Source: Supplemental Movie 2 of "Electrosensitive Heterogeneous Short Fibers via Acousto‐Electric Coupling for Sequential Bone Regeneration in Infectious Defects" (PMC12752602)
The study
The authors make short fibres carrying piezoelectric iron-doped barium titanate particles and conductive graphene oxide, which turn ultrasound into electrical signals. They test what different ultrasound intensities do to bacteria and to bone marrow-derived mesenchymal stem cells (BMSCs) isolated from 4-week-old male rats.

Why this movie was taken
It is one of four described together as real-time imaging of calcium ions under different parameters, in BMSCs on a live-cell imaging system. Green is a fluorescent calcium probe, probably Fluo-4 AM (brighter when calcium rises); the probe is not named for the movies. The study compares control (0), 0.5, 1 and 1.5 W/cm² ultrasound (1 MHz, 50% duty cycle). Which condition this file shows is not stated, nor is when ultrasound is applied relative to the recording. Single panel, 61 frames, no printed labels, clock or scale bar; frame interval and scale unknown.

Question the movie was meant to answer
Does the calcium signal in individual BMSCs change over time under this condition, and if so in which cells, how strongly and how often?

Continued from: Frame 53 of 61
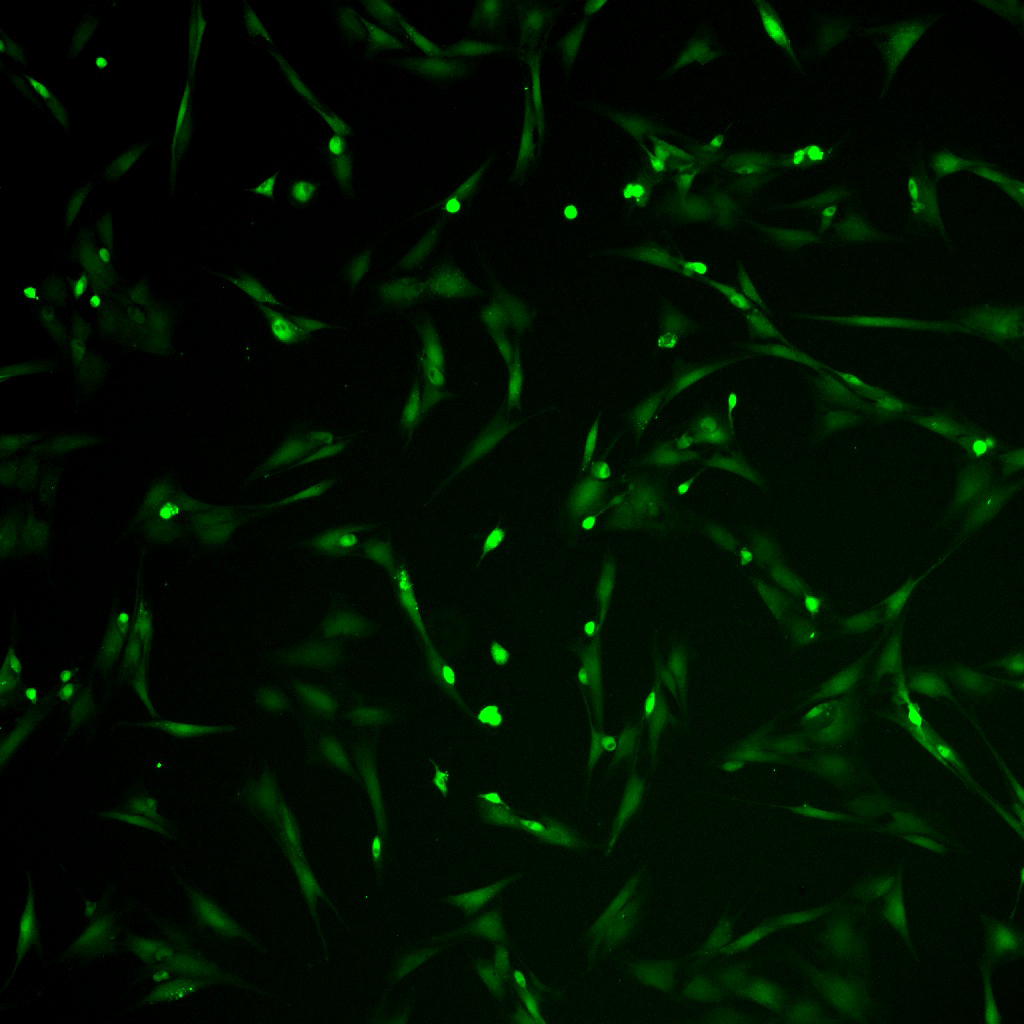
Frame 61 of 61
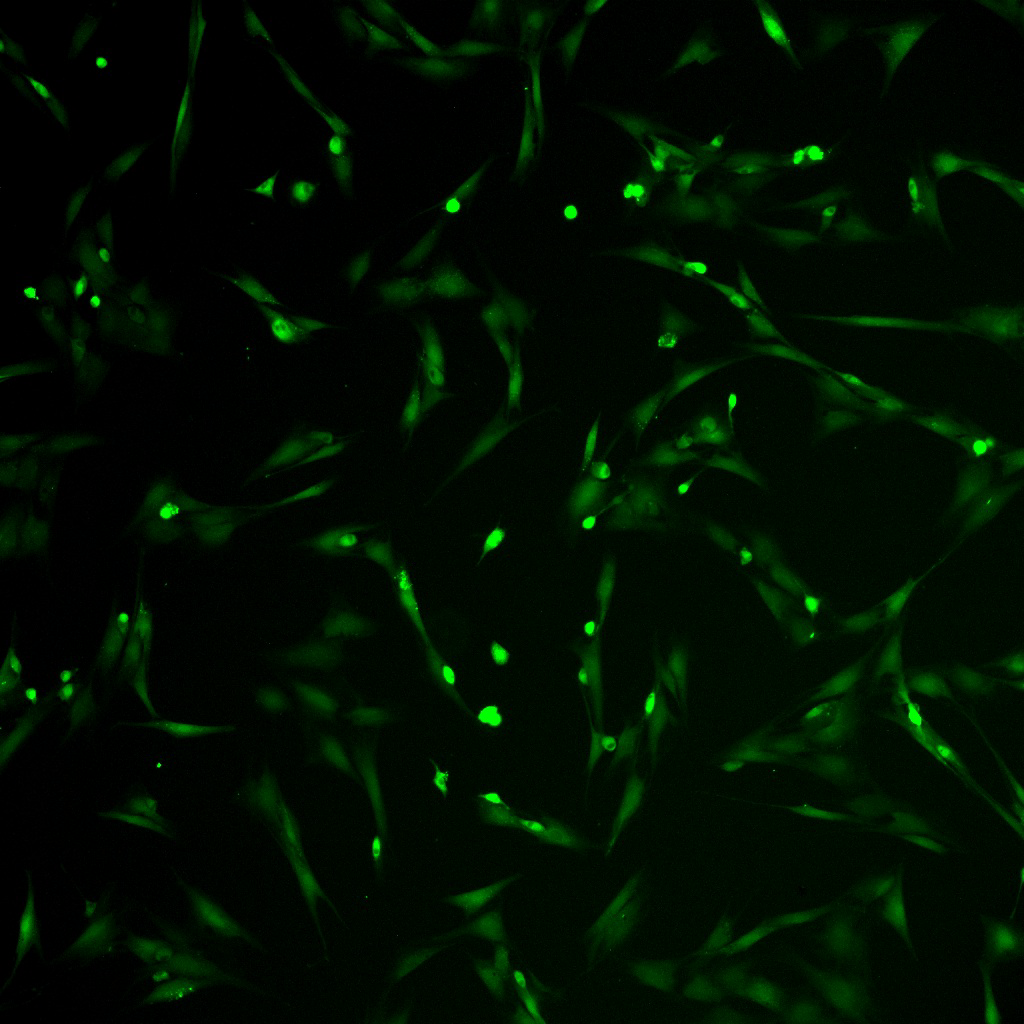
Nearly all BMSCs end the recording as they began, and no new calcium transient appears through frame 61. The field is darker than at the start, but the empty spaces have lost at least as much light as the cells, so the dimming does not report a fall in calcium. The compact bright cells mostly keep their signal, so there is still no sign of sudden dye loss or injury.

The answer to the movie's question is therefore that a very few cells respond, briefly and locally: two spindle cells from frame 15 and one spread cell between frames 21 and 25, none of them repeating. The rest show no clear change; very brief, very local or slow changes remain possible.

The absence of spread between touching cells says little about their coupling. In other work, MSCs pass signals through connexin 43 gap junctions and released ATP, but a wave needs a cell to start it. The clear flare at frame 23 did not light its neighbours, which could mean weak coupling or simply too small a signal to pass on. The sparse record suits an unstimulated control with occasional spontaneous spikes, but weak ultrasound or a balanced, already raised calcium level remains possible.

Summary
BMSCs keep cytosolic calcium low by balancing channel entry and store release against pumps that return it to the endoplasmic reticulum and out of the cell. In other work, ultrasound or electrical stimulation can tip that balance through Piezo1, voltage-gated channels or IP3 receptors. Here nearly all cells hold steady, but three spread cells break the quiet briefly. At frame 15 one spindle cell's thin process more than doubles its signal over its surroundings and fades over about ten frames, while part of a second, separate cell jumps by about 15%. At frame 21 a spot at a third cell's edge brightens, peaks at frame 23 about three-quarters above baseline as a weaker rise crosses the cell, and recovers by frame 25. No neighbour follows and none repeats.

The whole field brightens until about frame 15, then dims steadily to the end. The spaces between cells change about as much as or more than the cells, so this reflects the medium, illumination or focus. The compact bright cells mostly stay bright, which fits thickness, dye load or lastingly raised calcium better than a passing spike. Most cells barely move, so the recording probably spans minutes rather than many hours.

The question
The calcium signal changes clearly in only three BMSCs, each once, locally and for a few to about ten frames. Frames 14–17 and 20–25 show this best. The movie answers the question partly. Cell traces otherwise flicker by only about 1%, so large, brief, cell-wide transients are unlikely elsewhere; very local changes, spikes between frames, slow drift and rises hidden by near-saturation in the brightest cells remain possible. The three companion movies, measured the same way, contain more rapid local brightening, though cell movement adds to the count in at least one. Their conditions are also unstated. The sparse activity fits an unstimulated control with spontaneous spikes, but weak ultrasound or a calcium level raised beforehand is not excluded, because condition, timing and frame interval are unknown.

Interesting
1. Two separate spindle cells start their flares in the same frame, 15, and a third cell's flare grows from one fixed spot at its edge. I am sure of the brightening, fairly sure it is calcium, unsure of the source. Local store release, channel entry or a briefly opened membrane pore could each do this. Repeats with a logged ultrasound clock, calcium-free medium, an IP3-receptor blocker and propidium iodide would separate them.

2. One isolated, very bright compact cell, already notched in frame 1, draws in a pointed spur, becomes more lobed and creeps by about a tenth of its width without losing its signal. This could be blebbing in a stressed BMSC or slow crawling by a small haematopoietic cell. I am fairly sure of the shape change, unsure of its cause. Faster, higher-magnification imaging with annexin V, propidium iodide and CD45 would separate these.

3. Several small bright cells carry a single thin tail and lie beside spread BMSCs. They may be retracting BMSCs or a separate marrow cell type. The shape is clear; identity is a guess. CD45, CD11b and CD90 staining, with tracking back to plating, would test it.

4. Some spindle cells contain a bright oval, perhaps their nucleus, since calcium dyes often appear brighter there, or a cell lying on top. My confidence is low. A nuclear stain with confocal sections would locate it; a calcium-insensitive dye would show whether the brightness reflects calcium.

